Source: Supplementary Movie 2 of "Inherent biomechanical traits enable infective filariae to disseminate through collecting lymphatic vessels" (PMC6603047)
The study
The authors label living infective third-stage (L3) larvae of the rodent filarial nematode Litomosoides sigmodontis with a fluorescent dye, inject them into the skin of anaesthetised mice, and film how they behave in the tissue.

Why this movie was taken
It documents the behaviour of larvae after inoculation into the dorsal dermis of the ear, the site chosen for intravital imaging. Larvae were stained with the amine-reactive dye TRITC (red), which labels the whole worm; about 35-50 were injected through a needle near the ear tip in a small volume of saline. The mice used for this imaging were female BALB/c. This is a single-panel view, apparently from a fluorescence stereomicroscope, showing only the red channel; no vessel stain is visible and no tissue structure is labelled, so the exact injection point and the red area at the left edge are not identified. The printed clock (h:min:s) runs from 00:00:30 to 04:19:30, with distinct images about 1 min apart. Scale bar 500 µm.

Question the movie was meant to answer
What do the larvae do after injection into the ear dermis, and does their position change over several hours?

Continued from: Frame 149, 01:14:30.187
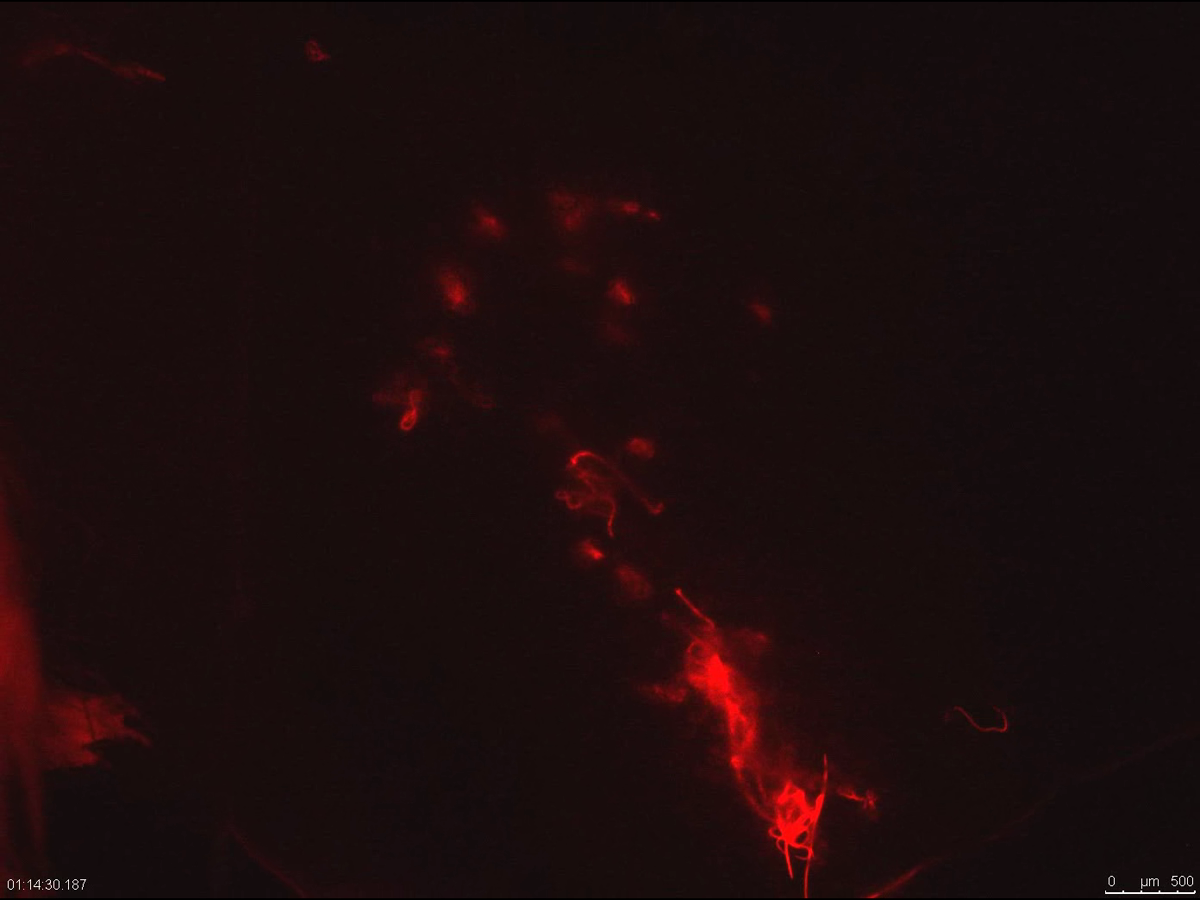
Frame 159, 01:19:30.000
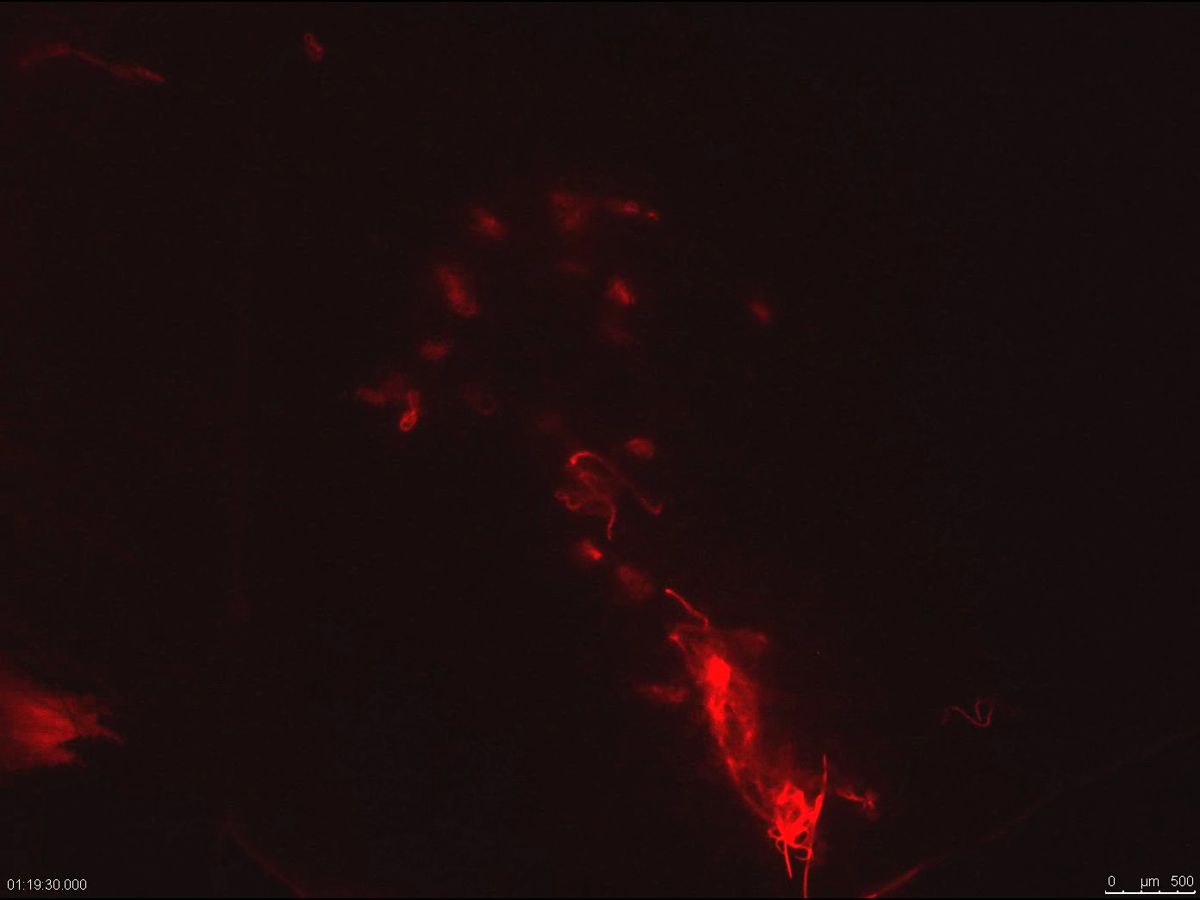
The larvae keep working their muscles without going anywhere. The worm at the deposit's inner end pulled its front back into a short hook by 16:00 past the hour, reached out again within a minute, and ends with its tip only about 0.06 mm sideways from where it began. The deposit has opened into a wider mesh with an extra bend beside that base, so its crowded worms are still pulling against one another. The isolated larva folded from a shallow wave into a tighter W in the same spot.

Between the central pair and the looped larva, a faint worm stretched into a thin line by 17:00 and had shortened again by 18:30, now ending as a small ring. The haze beside the looped larva has also changed outline while the loop itself held still, which favours a second, deeper worm.

The unidentified edge structure shifted abruptly in the last minute while the larvae kept their places, so it probably lies outside the tissue holding them.

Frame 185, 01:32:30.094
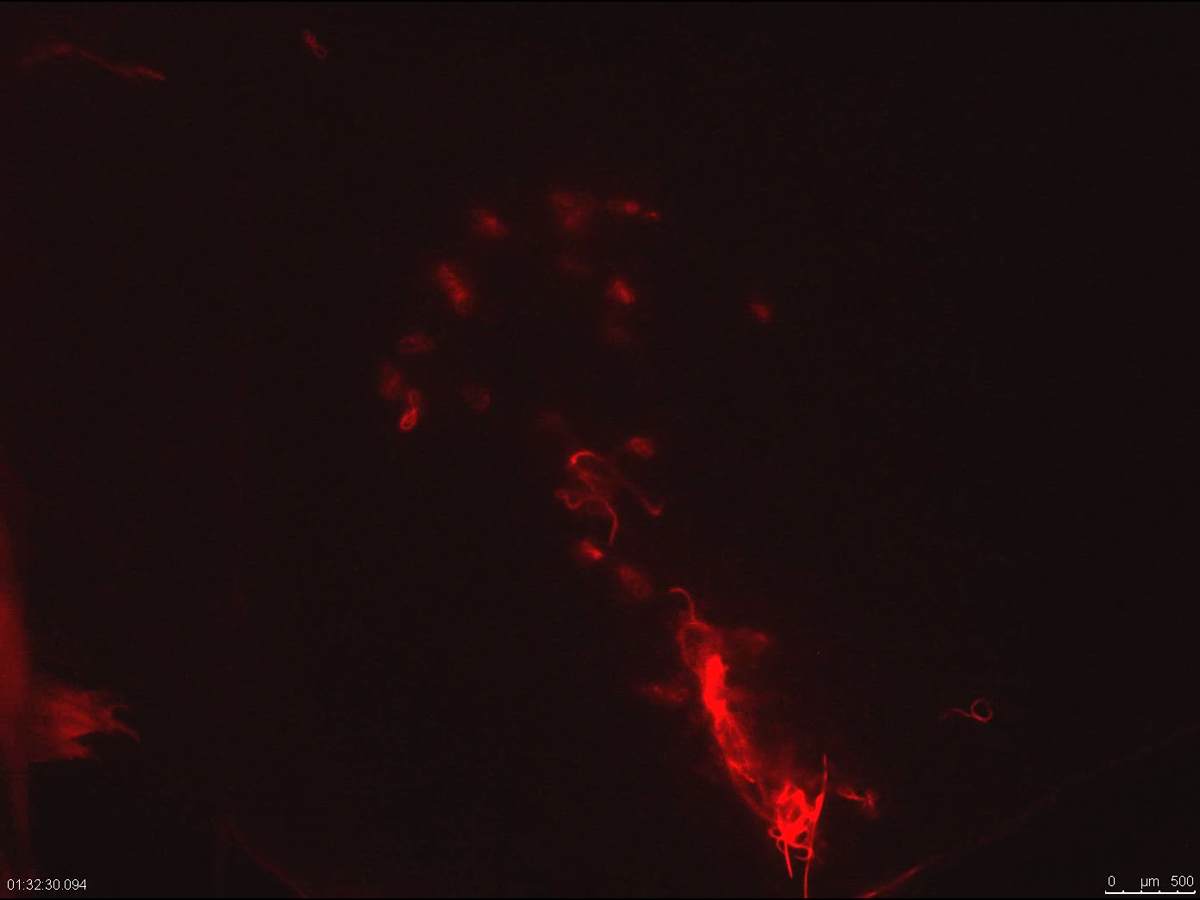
The larvae keep flexing within small territories, and another 13 minutes of muscle work has produced almost no travel. The worm at the deposit's inner end stayed nearly straight until about 84 minutes, then curled its front into a hook by 86 and has held it since. Its tip is within about 0.05 mm of its earlier place, which still fits a free front bending on a held rear. Behind it, the deposit narrowed, leaving a rounded loop at its inner end.

Beside the looped larva, the hazy worm drew in its outstretched end by 84 minutes and stayed compact, while the loop held still, strengthening the case for two animals. A neighbour shifted about 0.1 mm toward them by 82 minutes and remained there, a small displacement or refolding. The faint worm nearer the central pair lengthened and shortened repeatedly. The isolated larva ran through waves before coiling its end, still in place.

The broad glow newly appearing at the edge is probably the unidentified structure or mount moving, not larvae arriving.

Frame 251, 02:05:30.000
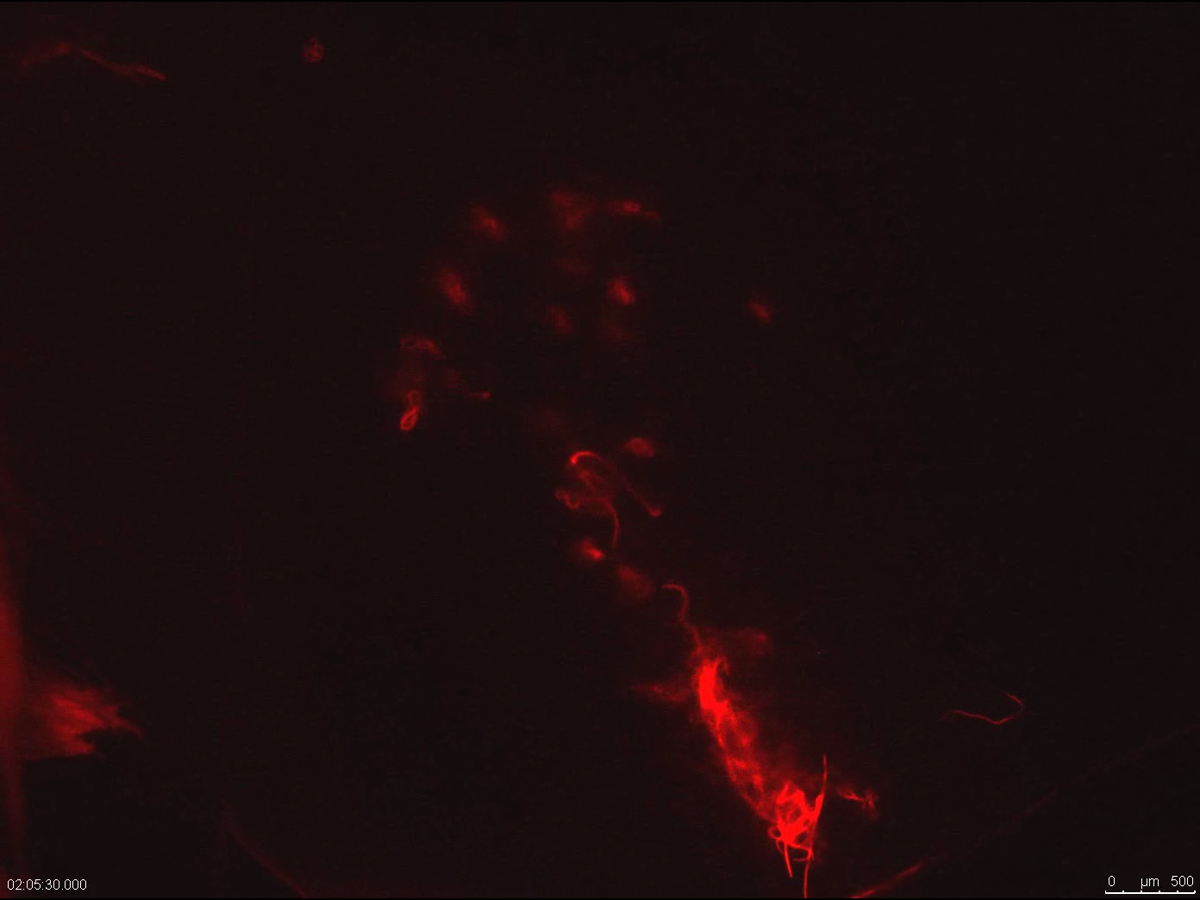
At just over two hours most larvae still bend in place, while one travels locally. A faint compact body drew away from the elongated larva among the inner group at 1:39-1:44 and then moved across the group, lying about 0.3-0.4 mm away by 2:05. It is probably the larva that crawled up to that neighbour about an hour earlier, now heading back the way it came. That makes it a wanderer with no sustained heading, though overlap with the neighbour leaves its identity uncertain.

At 1:38 a long thin body reached out from beside the hook at the deposit's inner end, about 0.2 mm beyond it, while the hook itself kept its shape; half a minute later it was gone. A second worm therefore probably shares that exit and can reach out and withdraw within a minute. The hook has stayed within about 0.05 mm since 1:43, in one of its quietest spells. The rounded loop behind it has drawn into the deposit.

The isolated larva uncoiled and re-posed as waves and hooks from its fixed end. The farthest larva folded from a narrow loop into a round knot, which fits coiling. The central pair and looped larva barely changed, so inactivity or confinement remains possible there.

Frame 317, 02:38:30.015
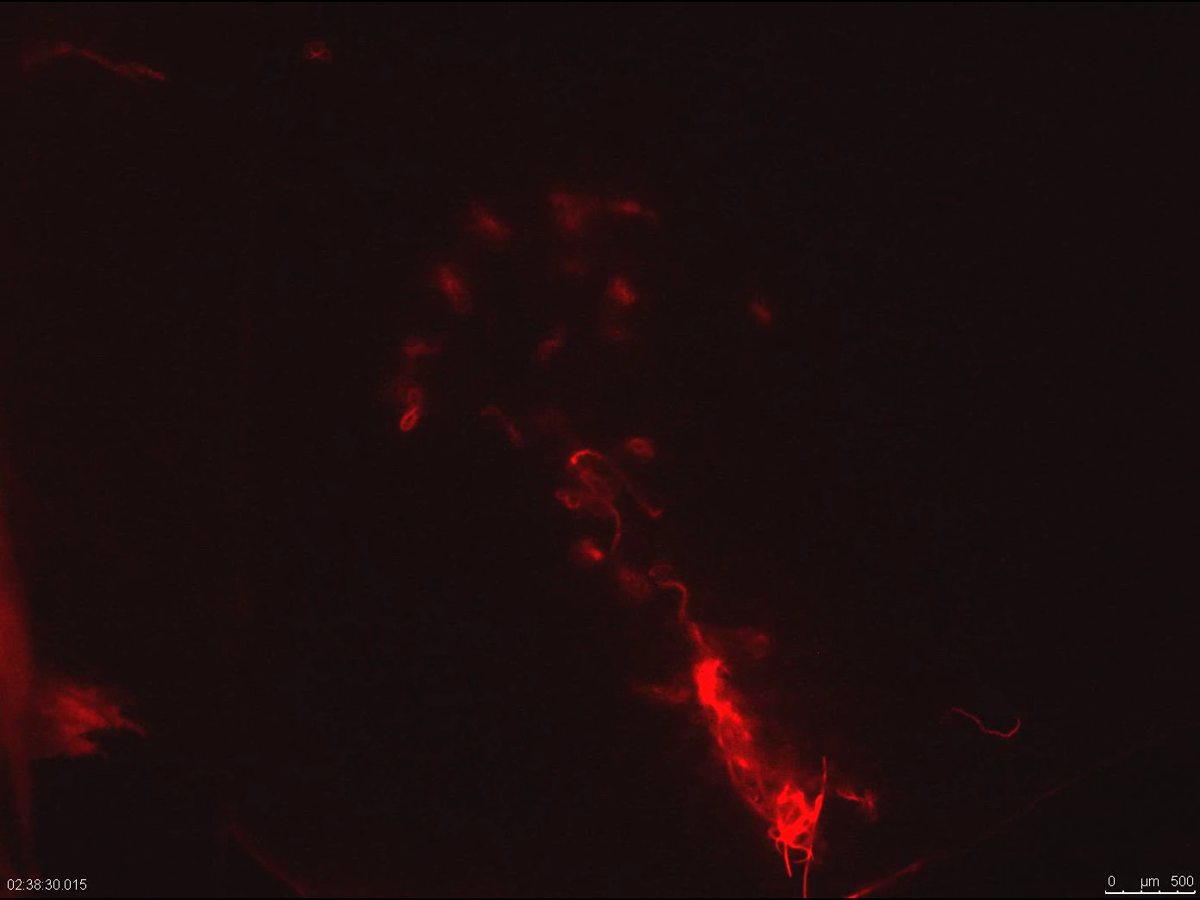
The larvae are still bending within small territories at two hours 38 minutes, and the wanderer has not become a clear migrant. What is probably the same faint body shifted about 0.2 mm toward the central pair by 2:16-2:22, then stayed in that neighbourhood and drew out into a thin bent form. That looks like local wandering rather than sustained directional crawling, though its weak signal leaves its identity uncertain. The faint worm near the looped larva lengthened and shortened repeatedly and now lies about 0.2 mm nearer the central pair, also well under a body length.

The farthest larva came out of its coil twice, at 2:27-2:30 and again at 2:33-2:36, stretching up to about 0.2-0.3 mm to one side before coiling in its old place. Coiling there is a reversible posture, not an arrested state, and the worm returns to the same pocket.

At the deposit's inner end the hook held steady. A small loop opened beside it at 2:33, and a faint segment now lies just beyond its tip, which favours a second worm sharing the exit. The isolated larva re-posed about its fixed end, while the central pair and looped larva hardly changed.

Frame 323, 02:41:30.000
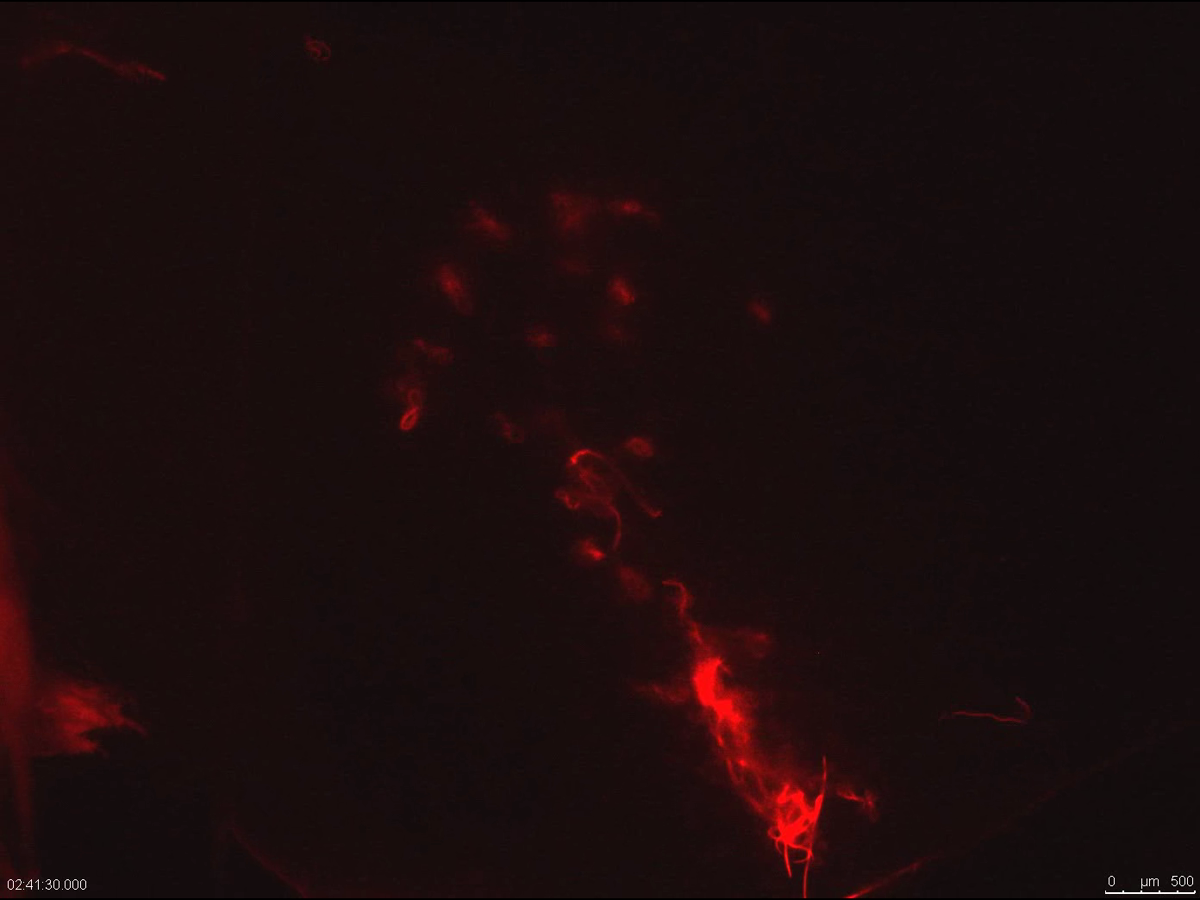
The larvae are still cycling through postures rather than travelling, and over these three minutes some bends recur. The isolated larva straightened with one end hooked up by 2:39:30, relaxed into a wave, folded more deeply at 2:40:30, and is now nearly straight with a hooked end again. Its other end has stayed in place throughout, so strong bending by working body-wall muscle is not converted into advance.

At the deposit's inner end, an extra strand folds beside the hook at 2:39:30-2:40:30, reaches about 0.2 mm beyond the tip at 2:41 and is then gone. The hook keeps its shape meanwhile and ends within about 0.05 mm of its start. A second, very active worm sharing the exit explains this better than one front swinging in and out of focus.

The faint worm near the central pair shortened, lengthened and shortened again, while the farthest larva's knot loosened into a ring. The central pair and looped larva held still.

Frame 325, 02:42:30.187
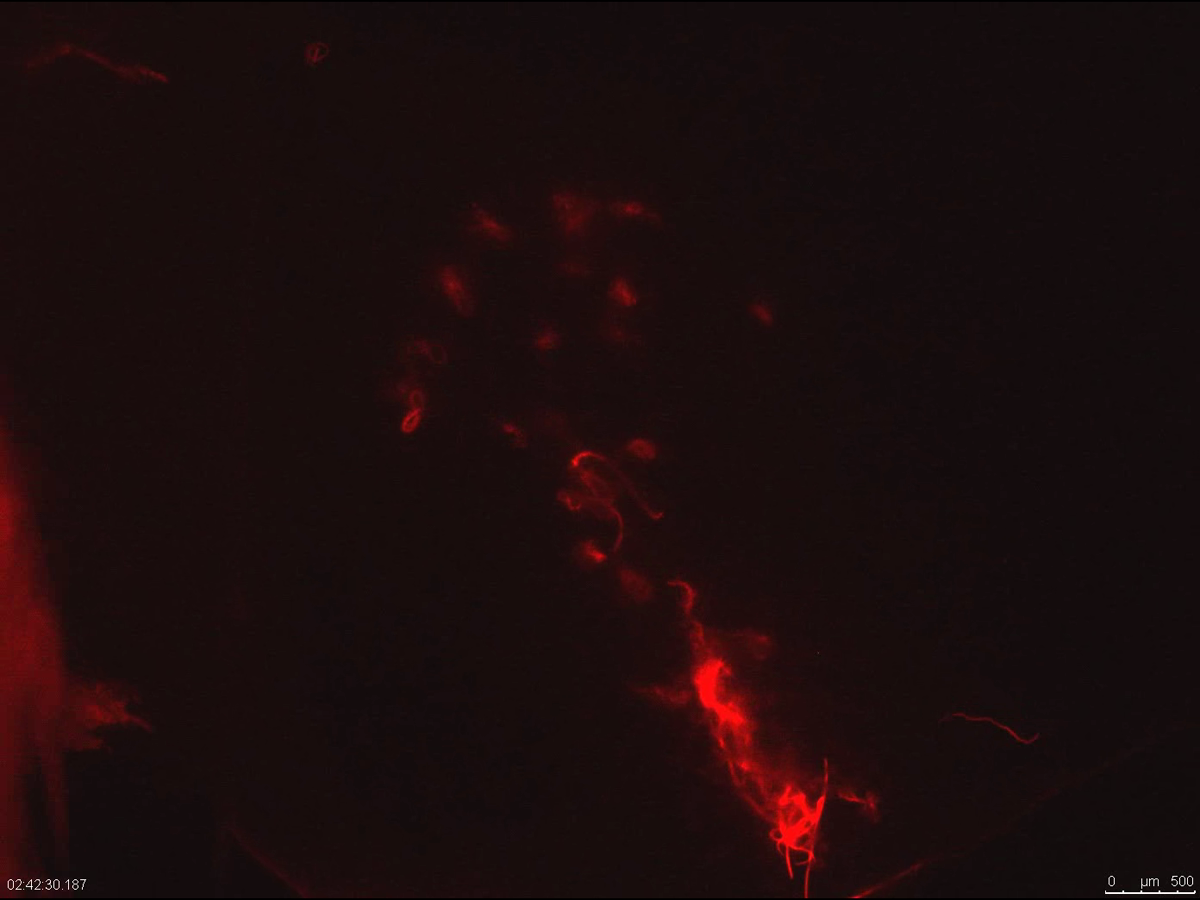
The isolated larva reverses its bend within half a minute, showing how quickly control of its body-wall muscle can switch sides. Its free end, hooked to one side at 2:41:30, has swung to the other by 2:42:00, and the body then relaxes into a shallow wave. That end sweeps about 0.25 mm while the opposite end hardly moves, so the worm again pivots about a held region. Grip by the matrix, or a body end that dips into a narrow space at another depth, would both leave the muscle bending a tethered body.

At the deposit's inner end, the hook reaches slightly outward as a thin arc at 2:42:00 and has retracted by 2:42:30. The larva next to the looped one contracts, then opens into a faint curl. The central pair and looped larva keep their shapes.

The edge structure expands abruptly in the last half-minute as the larvae shift together by about 10 µm, probably from ear or mount motion rather than crawling.

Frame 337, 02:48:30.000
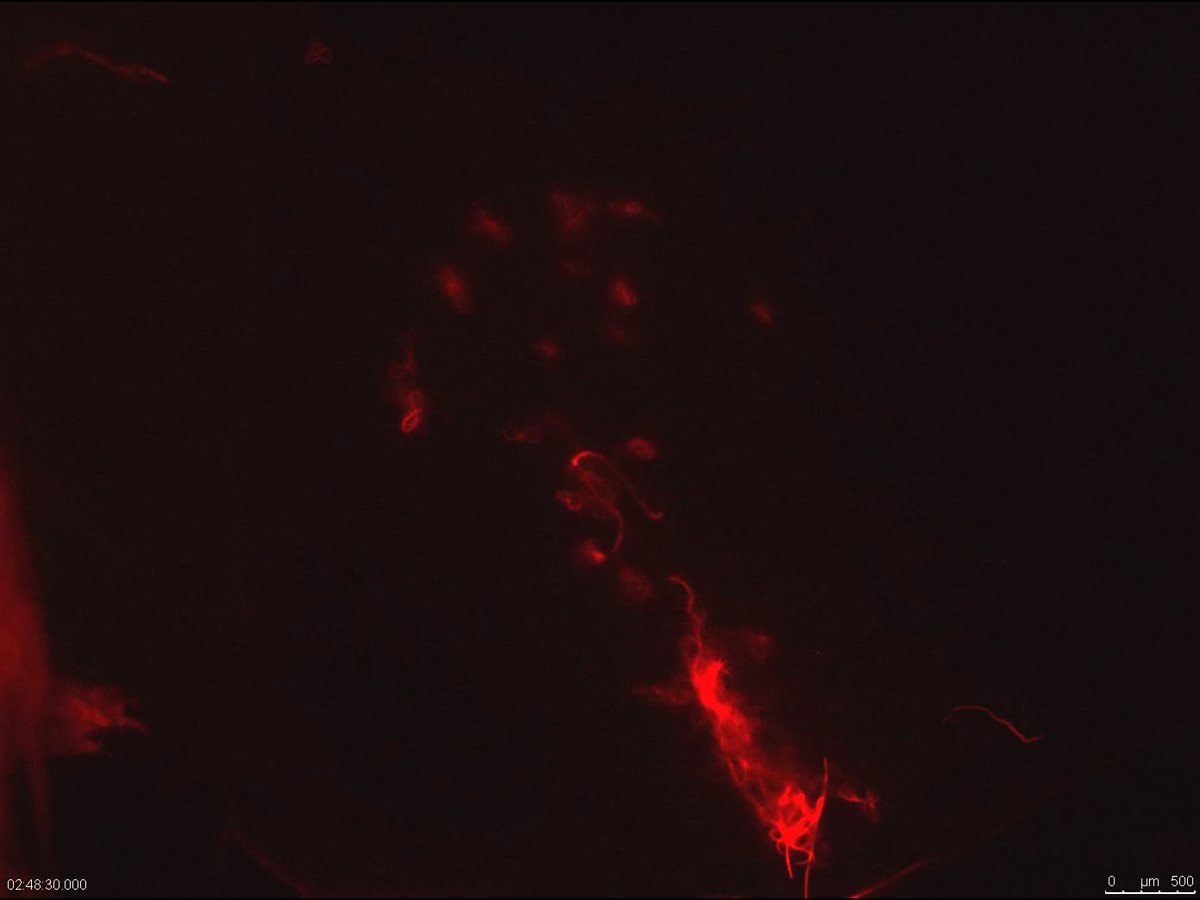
The larvae spend another six minutes flexing without dispersing. The isolated larva fits the pivot idea: its free end drops, lifts by 2:44:30, drops, hooks up again by 2:47:30 and drops once more, while the opposite end stays nearly fixed. Its body-wall muscles therefore keep reversing the bend around what is probably a held region. With a view every half minute, faster strokes could be missed.

The worm at the deposit's inner end switches between hooked and straighter postures and finishes as a slender S continuous with the mass. Its tip is almost where it began, so it has unfolded rather than advanced. The larva next to the looped one drew its curl in toward it, while the looped larva again kept its shape. The faint worm near the central pair stretched sideways, and the farthest larva packed its ring into a tighter knot.

The central pair held still. The edge structure retreated while the larvae kept their places, so its motion is again separate from theirs.

